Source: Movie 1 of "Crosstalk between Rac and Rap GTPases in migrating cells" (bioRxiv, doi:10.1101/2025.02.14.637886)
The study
The authors use live activity sensors and light-based perturbations in A431 cells, a human keratinocyte-derived cancer line, to study how the small GTPases Rap, Ras and Rac behave during cell migration and whether they influence one another.

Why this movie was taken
It is part of the basic description of Rap and Ras activity, with no perturbation described. A cell co-expresses two sensors at low level: mCitrine-2xRalGDS-GBD, which preferentially binds active Rap, and 2xRaf-GBD-mCherry, which preferentially binds active Ras. Each moves from the cytosol to the plasma membrane when its GTPase is active there, so TIRF microscopy, which images the cell's attached underside, shows more signal. Top panel: Rap sensor (grey). Middle: Ras sensor (grey). Bottom: merge, Rap green and Ras magenta. No separate volume marker is shown. Live imaging was at 37 °C; 12 frames per min, 180 frames, with a printed clock (h:min) from 00:00 to 00:14. No scale bar is visible in the frames checked.

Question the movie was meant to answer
Where and when are Rap and Ras active in the attached area of the cell, and how does each signal relate to movements of the cell edge?

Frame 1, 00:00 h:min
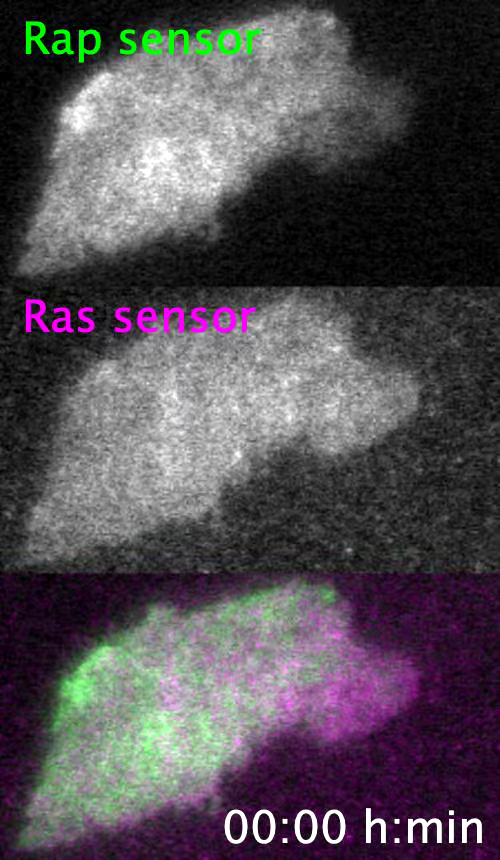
An A431 cell clings to glass through its basal membrane, where Rap and Ras act as switches: exchange factors load them with GTP, GAPs turn them off, and only the GTP-bound forms recruit effectors. In other cells, active Rap promotes integrin adhesion through effectors such as RIAM and talin and can feed into Rac-driven actin protrusion, while active Ras signals through Raf and PI3K. Here the RalGDS and Raf binding domains report where each switch is on, and the movie tests whether those zones track the advancing and retreating of the edge.

At the start the cell is already polarized in Rap activity. The Rap sensor is concentrated in a patch along one flank and in a broad central area of the attached membrane, but falls off sharply in a lobe at the opposite end. The Ras sensor fills that lobe about as strongly as the rest of the cell, so the lobe is attached and its low Rap signal is probably a real local deficit rather than poor contact. Ras activity therefore looks nearly uniform, though its weaker signal could hide modest gradients. The Rap-rich flank may be a protruding front and the Rap-poor lobe a retracting rear, but one frame cannot show motion.

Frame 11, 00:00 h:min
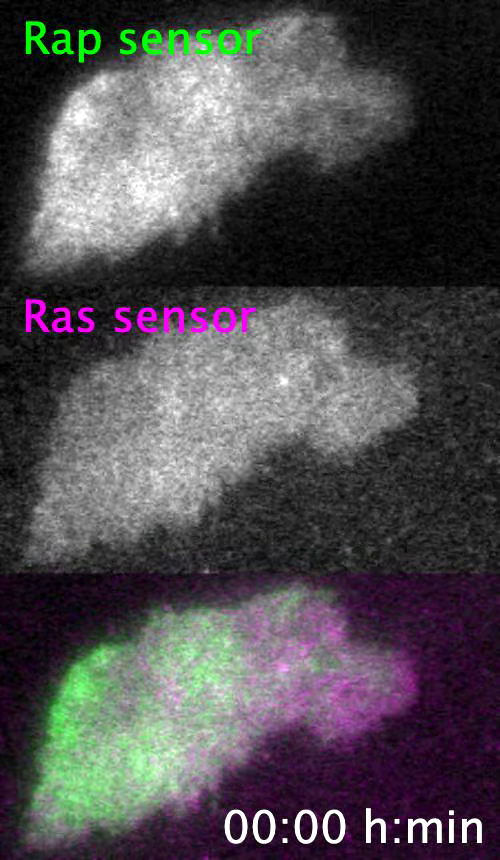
Rap activity is being redistributed within less than a minute, so its pattern is a dynamic balance of local loading and GTP hydrolysis, not a fixed polarity. The compact Rap patch on the flank first brightens, then spreads along that flank toward the pointed corner into a broad band, while that part of the flank bulges slightly outward. This fits a Rap-active zone accompanying modest protrusion, probably through local exchange-factor activation and perhaps Rac-driven actin, though the movement is too small to say which leads.

The flank just beyond the patch, toward the lobe, does the opposite: a small bump there draws in by about 2% of the cell's length, although its Rap falls only a little. Along the edge near the lobe, the thin Rap-rich rim fades and the corner also draws in slightly. The lobe stays attached and its Rap signal rises a little, especially near its margin. It shows no clear retraction yet, and its deficit is shallower than at the start.

The Ras sensor stays broadly even and does not build up in the Rap-rich flank, which argues against simple membrane thickening or closer contact as the cause of the Rap band.

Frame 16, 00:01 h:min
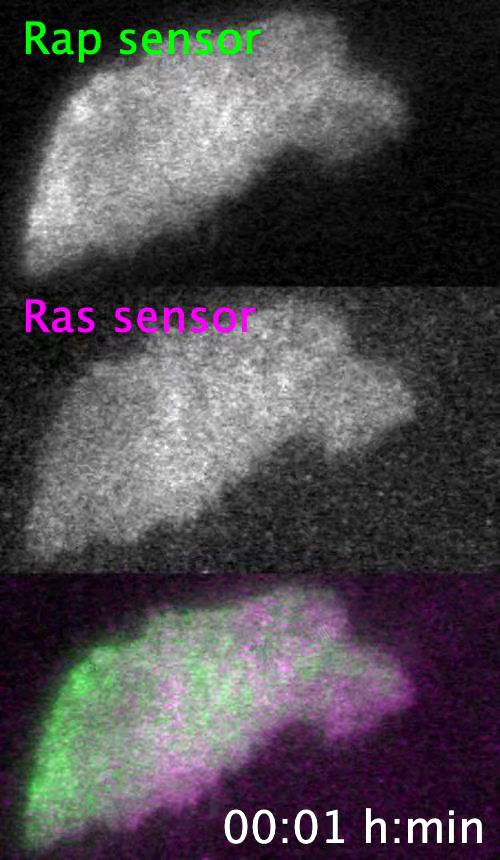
Rap activity is now concentrating at an advancing edge while it drops along the opposite margin, so the cell's polarity is getting sharper. The Rap-rich band shifts along the flank toward the cell's pointed corner, and there the flank pushes outward, filling a shallow hollow, while the part that was brightest first dims and barely moves. Local Rap loading therefore tracks the site of protrusion, but both change together and neither clearly leads.

Behind this front, the broad interior Rap zone fades, most strongly toward the side opposite the flank. That margin becomes Ras-rich relative to Rap, and its ragged projections draw in slightly. Rap there is probably being turned off by GAPs, or losing exchange-factor input.

The Ras sensor shows no matching flank band; it looks somewhat weaker there than in the cell's middle, supporting Rap-specific recruitment. The lobe narrows slightly but regains some Rap along its outer side, so a persistently Rap-poor retracting rear no longer describes it well.

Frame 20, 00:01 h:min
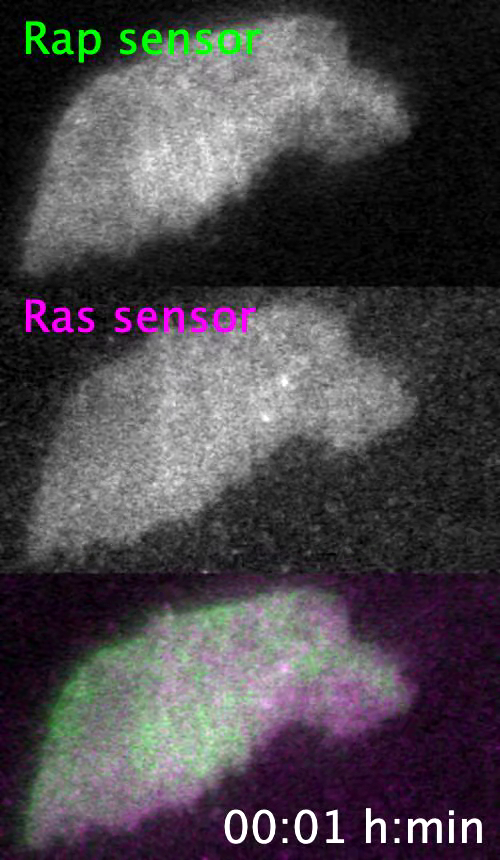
Rap activity at the front is collapsing and re-forming in the interior. The flank band briefly tightens near the pointed corner, then dims within about 10 to 20 seconds, while a broad Rap-rich patch builds in the cell body and reaches toward the opposite margin. The membrane between shows no travelling crest, so Rap is probably being inactivated by GAPs at the flank and loaded separately inside, though freed sensor rebinding elsewhere could contribute. The sharpening polarity I described earlier was therefore transient.

The flank stops advancing and begins to withdraw, by about 1% of the cell's length within these 20 seconds, as its Rap falls. Losing Rap thus coincides with a switch from protrusion to slight retraction there. The opposite margin stays nearly still beside the new patch, so high Rap near a margin does not immediately push it outward.

The Ras sensor shows no matching shift, keeping the change Rap-selective. It does gather in two small, persistent spots near the lobe's base, perhaps vesicles or sensor clusters. The lobe's inner side remains Rap-poor yet attached.

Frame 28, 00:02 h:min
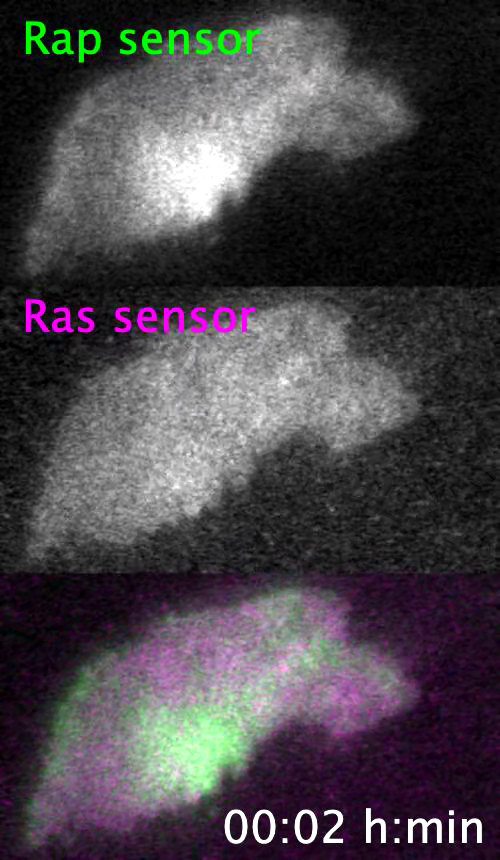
Active Rap is now condensing into one intense focus beside the ragged margin. Over about 40 seconds the diffuse patch in the cell body brightens and its peak settles against that margin, while the interior toward the flank dims. Local Rap loading, perhaps reinforced by positive feedback on exchange factors, probably outpaces GAPs there; competition for a limited pool of sensor could deepen the dimming elsewhere.

A second Rap zone flares along the lobe's outer side and base midway through, then fades as the main focus peaks, so neighbouring zones run on separate timings.

The margin beside the focus becomes more notched but does not clearly advance. The far flank, now losing Rap, keeps withdrawing, by a further 1 to 2% of the cell's length. Low Rap therefore goes with retraction on one side, while high Rap on the other has not yet produced protrusion and may be serving adhesion instead.

The Ras sensor rises at most slightly at the focus, within what weak Ras activation, closer membrane contact or bleed-through could explain. The two Ras spots disappear, so "persistent" was too strong.

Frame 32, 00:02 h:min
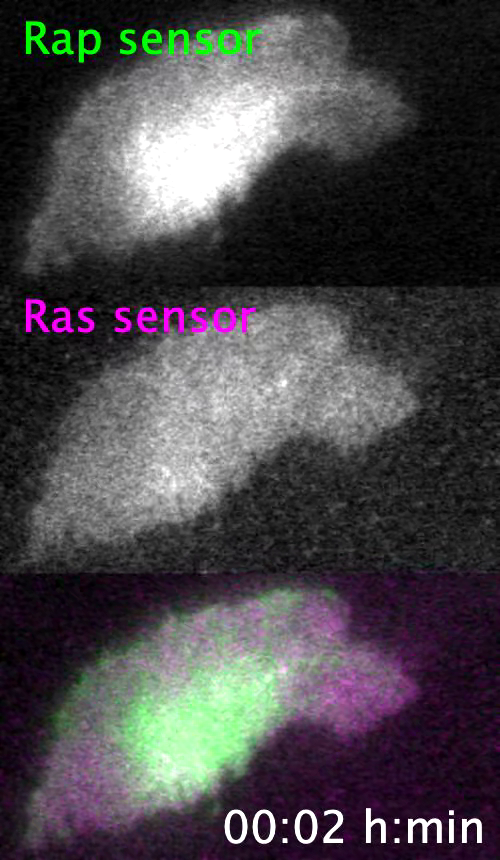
Active Rap is spreading outward from its focus faster than GAPs can clear it. Over about 20 seconds the focus enlarges into a broad domain, extending along the margin toward the lobe's base and inward across the cell body. The centre is too bright to show whether it is being diluted, but the attached membrane as a whole gains roughly a tenth more sensor. Spreading of existing Rap-GTP cannot add signal, so new Rap is probably being loaded, perhaps through positive feedback on exchange factors.

The spread stops at the lobe's base. The lobe stays Rap-poor, and even loses some, although the Ras sensor still shows it attached, which suggests stronger GAP activity or little exchange-factor input there. Along the far flank, Rap weakens only toward the pointed corner and rises toward the lobe.

The notched margin beside the domain barely moves, so even this much Rap activity has not yet driven clear protrusion; any response must be delayed or need another input.

The Ras sensor shows only a faint, patchy rise within the domain. One small Ras spot is visible again near the lobe's base, so these spots come and go.

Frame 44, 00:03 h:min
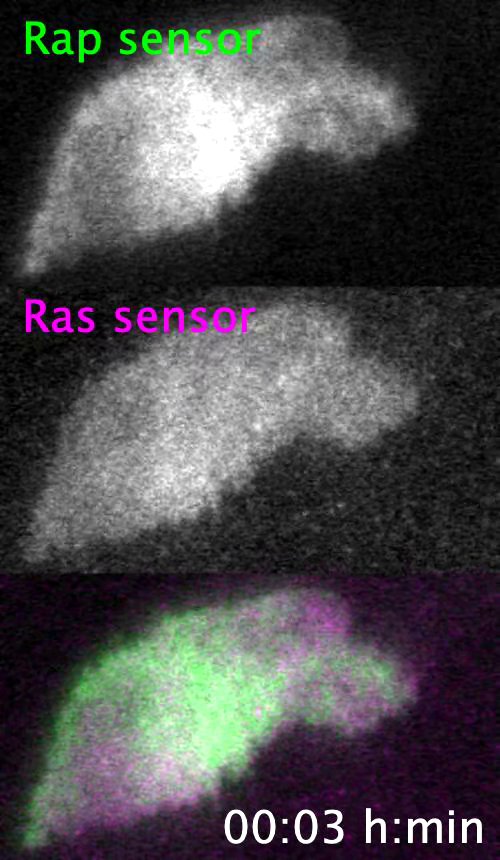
Rap is now being switched off across much of its interior domain and back on at the cell edge. The saturated domain holds for about half a minute, then dims from the side nearest the pointed corner, leaving a smaller core near the lobe's base. Inactivation by GAPs is probably overtaking loading there.

The far flank regains Rap before the domain collapses: a small rim patch flares first, then Rap extends along the edge to the pointed corner as the flank bulges slightly outward. Since the patch appears while the interior is still saturated, released sensor alone is unlikely to explain it, which favours local loading. The pointed tip, still only modestly Rap-rich, begins to lengthen by about 1% of the cell's length. The lobe's margin also gains Rap, so its exclusion was temporary. The notched margin still does not advance.

The Ras sensor strengthens modestly near that margin and stays raised as Rap falls. This lag argues against bleed-through and suggests weak, delayed Ras activation, though closer membrane contact remains possible.

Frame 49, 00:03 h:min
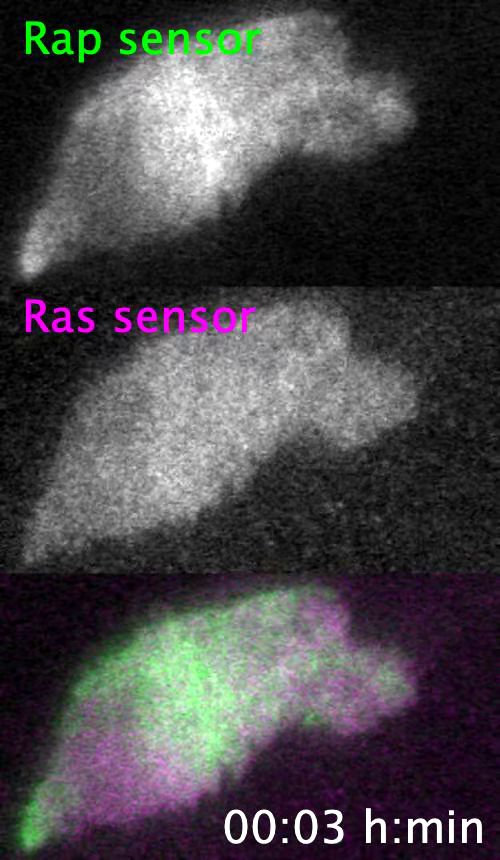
Active Rap is being cleared from most of its interior domain while it builds up at the pointed corner. The core near the lobe's base loses its saturation over about 25 seconds, fading most beside the notched margin, and what remains stretches across the cell body toward the flank. GAPs are probably still outpacing loading there.

The pointed corner brightens steadily, separated from the core by membrane that stays dim. Rap-GTP has therefore probably been loaded locally rather than flowing across, although sensor freed from the core could add to the signal. The tip pushes out a little further, by up to about 1% of the cell's length, so Rap here is building up at an edge that is already extending. The notched margin draws in at most slightly as its Rap falls.

The Ras sensor shows no matching build-up at the tip, and its earlier rise near the notched margin evens out. That is consistent with a weak, transient Ras response trailing Rap, but a passing change in membrane contact would look similar.

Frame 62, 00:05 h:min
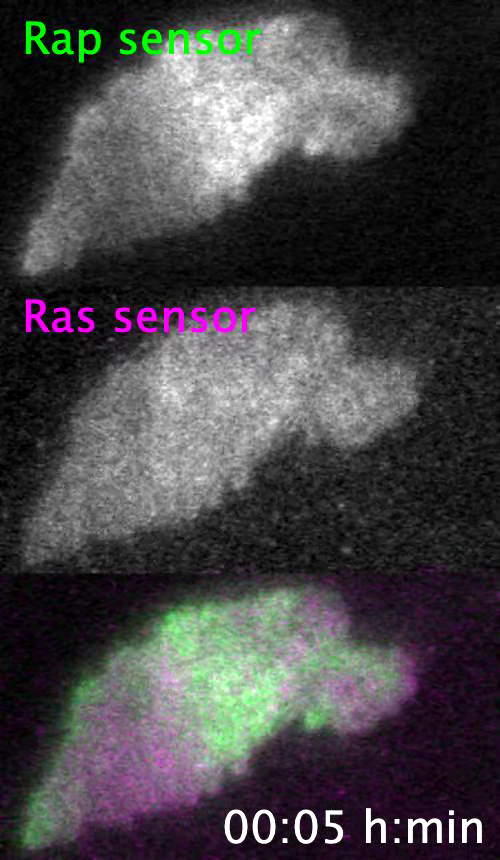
Active Rap is shifting across the cell body toward the lobe's base, and the earlier clearing proves to have been interrupted. The core re-brightens for about 20 seconds, then fades on its pointed-corner side while staying bright on its lobe side, so its peak drifts over roughly 40 seconds. Loading is probably renewed on one side while GAPs catch up on the other; gradual drift fits a spreading activity better than the separate flares seen before, though diffusion of Rap-GTP may contribute.

A small Rap focus appears on the lobe's inner margin while the membrane between it and the core is still dimmer, suggesting local loading, perhaps at an adhesion or small ruffle. The pointed corner stays Rap-rich for most of the interval while its tip finishes extending, then both turn: Rap fades and the tip starts to draw back. A small bulge on the far flank collapses within about 30 seconds although its Rap stays fairly high, so Rap alone does not hold an edge out. The notched margin also stays nearly still beside the moving core.

The Ras sensor remains broadly even and follows neither the drift nor the new focus, so the redistribution is largely Rap-selective.

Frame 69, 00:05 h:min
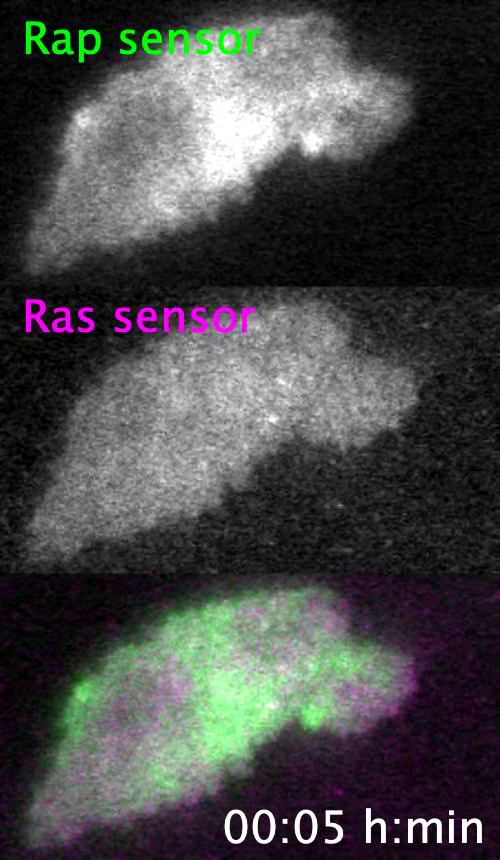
Active Rap is being reloaded near the lobe's base and then along the notched margin, reversing the earlier drift. Over about 10 seconds the core regains saturation, and it stays intense for the rest of the interval. Only in the last 10 to 15 seconds does Rap rise along the margin toward the pointed corner, with a local bright spot partly set apart from the core. That spot suggests fresh loading at the margin, perhaps triggered by spread from the core, rather than diffusion of Rap-GTP alone.

The lobe's inner-margin focus persists and intensifies, and a rim patch on the far flank flares where the edge moves out slightly, while the membrane behind it stays dim, so several sites load Rap at once. This argues against simple competition for a fixed sensor pool. The pointed tip loses Rap and draws back by roughly 2% of the cell's length, undoing its recent extension. The notched margin does not clearly advance.

The Ras sensor stays broadly even apart from a small spot reappearing near the lobe's base, so the reloading is largely Rap-selective.

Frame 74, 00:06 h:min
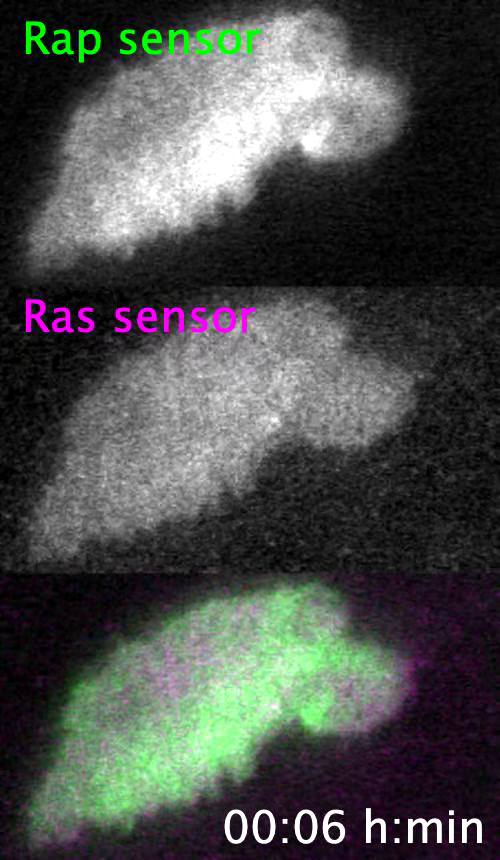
Active Rap is spreading from the core into a continuous band along the notched margin, from the lobe's base almost to the pointed corner. The margin brightens progressively over about 25 seconds, and the bright spot that stood partly apart is absorbed into the band. Because the core stays intense while the margin gains signal, new loading is probably spreading through membrane that can already respond, with diffusion of Rap-GTP helping to bridge the gaps. Rap also rises from the core across the lobe's base, and the focus on the lobe's inner margin persists.

The far flank's rim patch fades as the band forms, so Rap polarity is tilting toward the notched margin. This margin now shows more distinct short projections and moves outward by about 1% of the cell's length, but only at its end nearest the lobe's base, where the core had already been intense for about half a minute. Toward the pointed corner the edge stays still despite gaining as much Rap. This could be a delayed protrusive response to the core, but Rap at the very edge rises as the edge moves, so the order is not settled.

The Ras sensor forms no matching band and keeps only its small spot near the lobe's base, so this spread is again largely Rap-selective.

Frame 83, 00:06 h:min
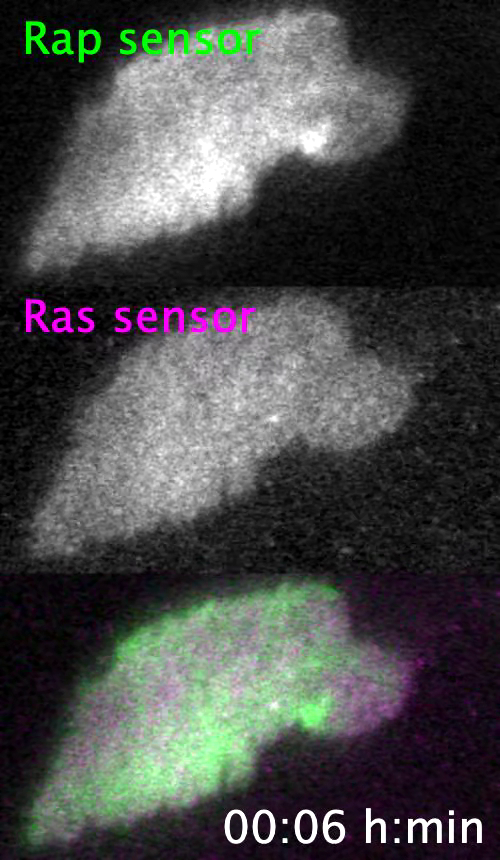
Active Rap is being cleared from the notched margin and reappearing at the far flank's rim, so polarity tips back across the cell. The band stays intense at first, then over the last 20 seconds or so GAPs probably outpace loading: signal falls through the cell body and lobe's base, leaving a smaller core beside the margin. The lobe's inner-margin focus survives this clearing, which suggests its own sustained exchange-factor input, perhaps at an adhesion or ruffle.

The flank now divides. Its part toward the lobe gains a Rap-rich rim and bulges by 1 to 2% of the cell's length, while the stretch toward the pointed corner loses Rap and draws in by about 2%, leaving a step between them. High Rap thus marks the edge that advances and low Rap the edge that withdraws, though which leads is unresolved. The pointed tip also regains some Rap without extending.

The notched margin nearest the lobe's base pushes out a little further while the band is intense, then holds as Rap falls; the rest of that margin barely moves. The Ras sensor rises by about 10% in the pointed-corner half of the cell body and falls near the lobe's base. It thus follows the Rap band weakly and late, so the switch is mainly but not purely Rap-selective.

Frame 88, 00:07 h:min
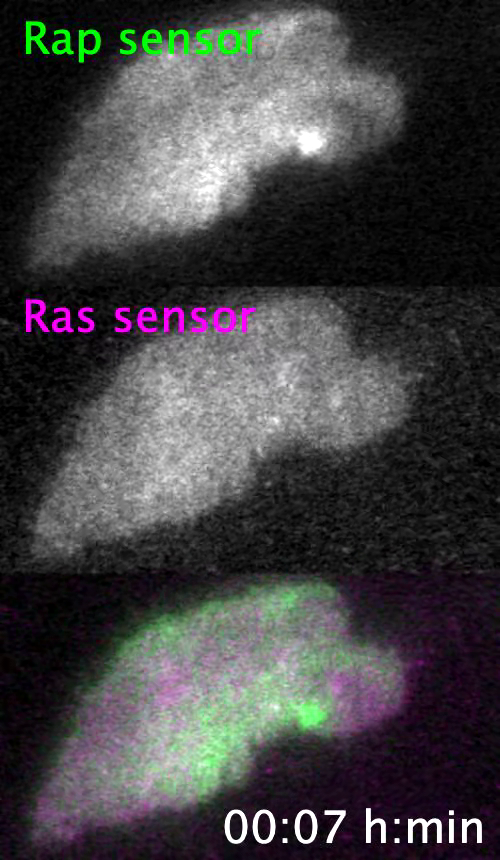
Active Rap is still being cleared from the pointed-corner half of the cell, while small edge zones outlast the clearing. Over about 25 seconds the core beside the notched margin shrinks toward the lobe's base, and the pointed corner loses Rap steadily, leaving Ras relatively dominant there. GAPs, or lost exchange-factor input, probably explain this.

The focus on the lobe's inner margin instead stays intense and compact. Because Rap-GTP should diffuse away within seconds, its persistence suggests sustained local loading or trapping, perhaps at an adhesion or a fold of membrane. The far flank keeps a fading Rap-rich rim toward the lobe, and Rap rises along the lobe's outer side, so the lobe is now divided between a Rap-richer outer arc and a Rap-poor inside.

The flank nearer the pointed corner and the lobe's tip, both Rap-poor, each draw in by up to about 1% of the cell's length, while the pointed tip at most draws in slightly and the notched margin stays nearly still. Losing Rap therefore goes with retraction at some edges but not all. The Ras sensor remains broadly even, with faint patches near the lobe's base that do not match the Rap focus.

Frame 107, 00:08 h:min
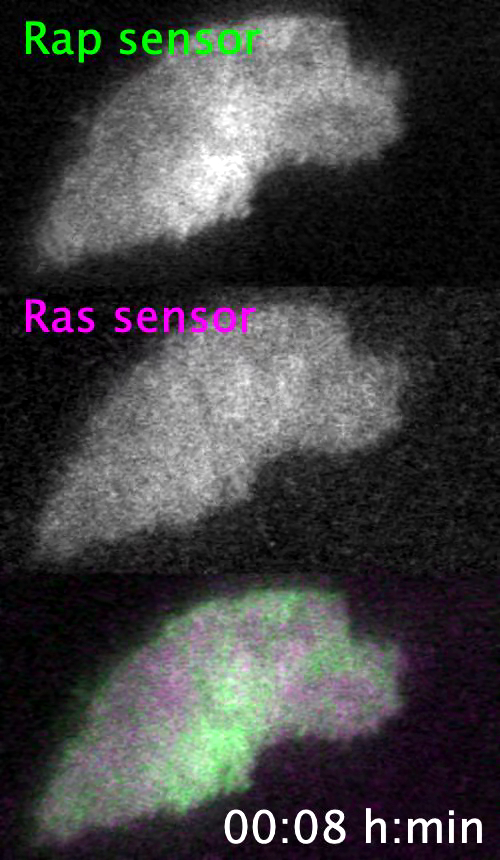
Active Rap is being reloaded through the cell body while its focus on the lobe's inner margin shuts off, and the cell pulls back its far flank. The core spreads toward that focus over about 45 seconds, forming an arc along the notched margin as the focus dims. The focus then disappears while the core stays intense, so its sustained loading or trapping has ended. Dispersal of its Rap-GTP, or sensor freed to bind elsewhere, may feed the arc, but the core's breadth suggests fresh loading too. The arc then becomes a narrower patch reaching inward toward the flank, while Rap partly recovers in the pointed corner and evens out across the lobe.

The whole far flank, with little Rap along most of its rim, withdraws by about 2% of the cell's length, and the lobe's tip by about 1%. On the opposite side, the notched margin beside the core and the lobe's inner margin by the focus advance by about 1%. The focus had been bright for more than a minute before this filling, so here Rap may precede protrusion or strengthen adhesion first.

The Ras sensor weakens along the withdrawing flank and rises only faintly in the cell's middle, so the reloading remains mainly Rap-selective.

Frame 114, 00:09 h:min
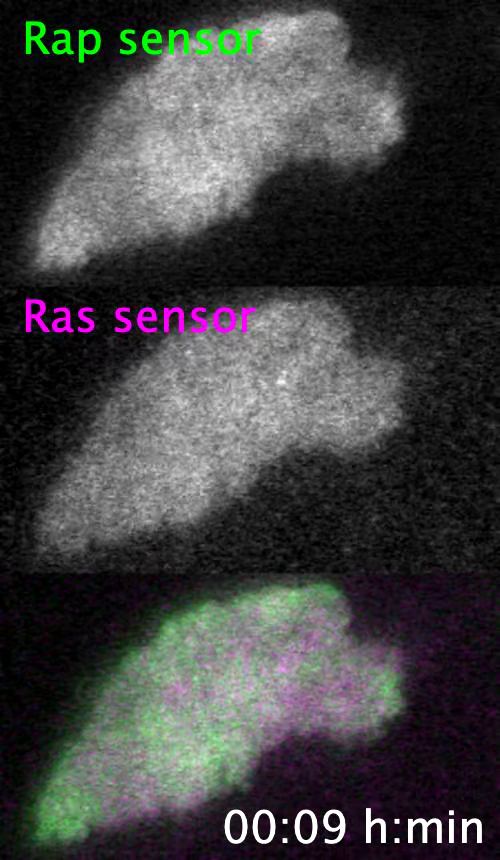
Active Rap is shifting from its interior core to the cell's periphery. The core beside the notched margin stays intense for about 20 seconds, then fades over the next 15 into a diffuse remnant, probably as GAPs outpace loading. The pointed corner brightens while the core is still strong, so local loading there is more likely than sensor freed by the core's collapse, although that could help sustain it.

The far flank also becomes Rap-rich along its rim, and its end beside the lobe rounds outward by about 1% of the cell's length, again pairing edge Rap with modest protrusion. The lobe's tip gains Rap late while its base stays relatively Rap-poor. The pointed tip still does not clearly advance. The notched margin holds the position it had just gained, neither bulging further nor promptly retracting as its Rap falls.

The Ras sensor stays broadly even apart from a small spot near the lobe's base, so this redistribution is Rap-selective.

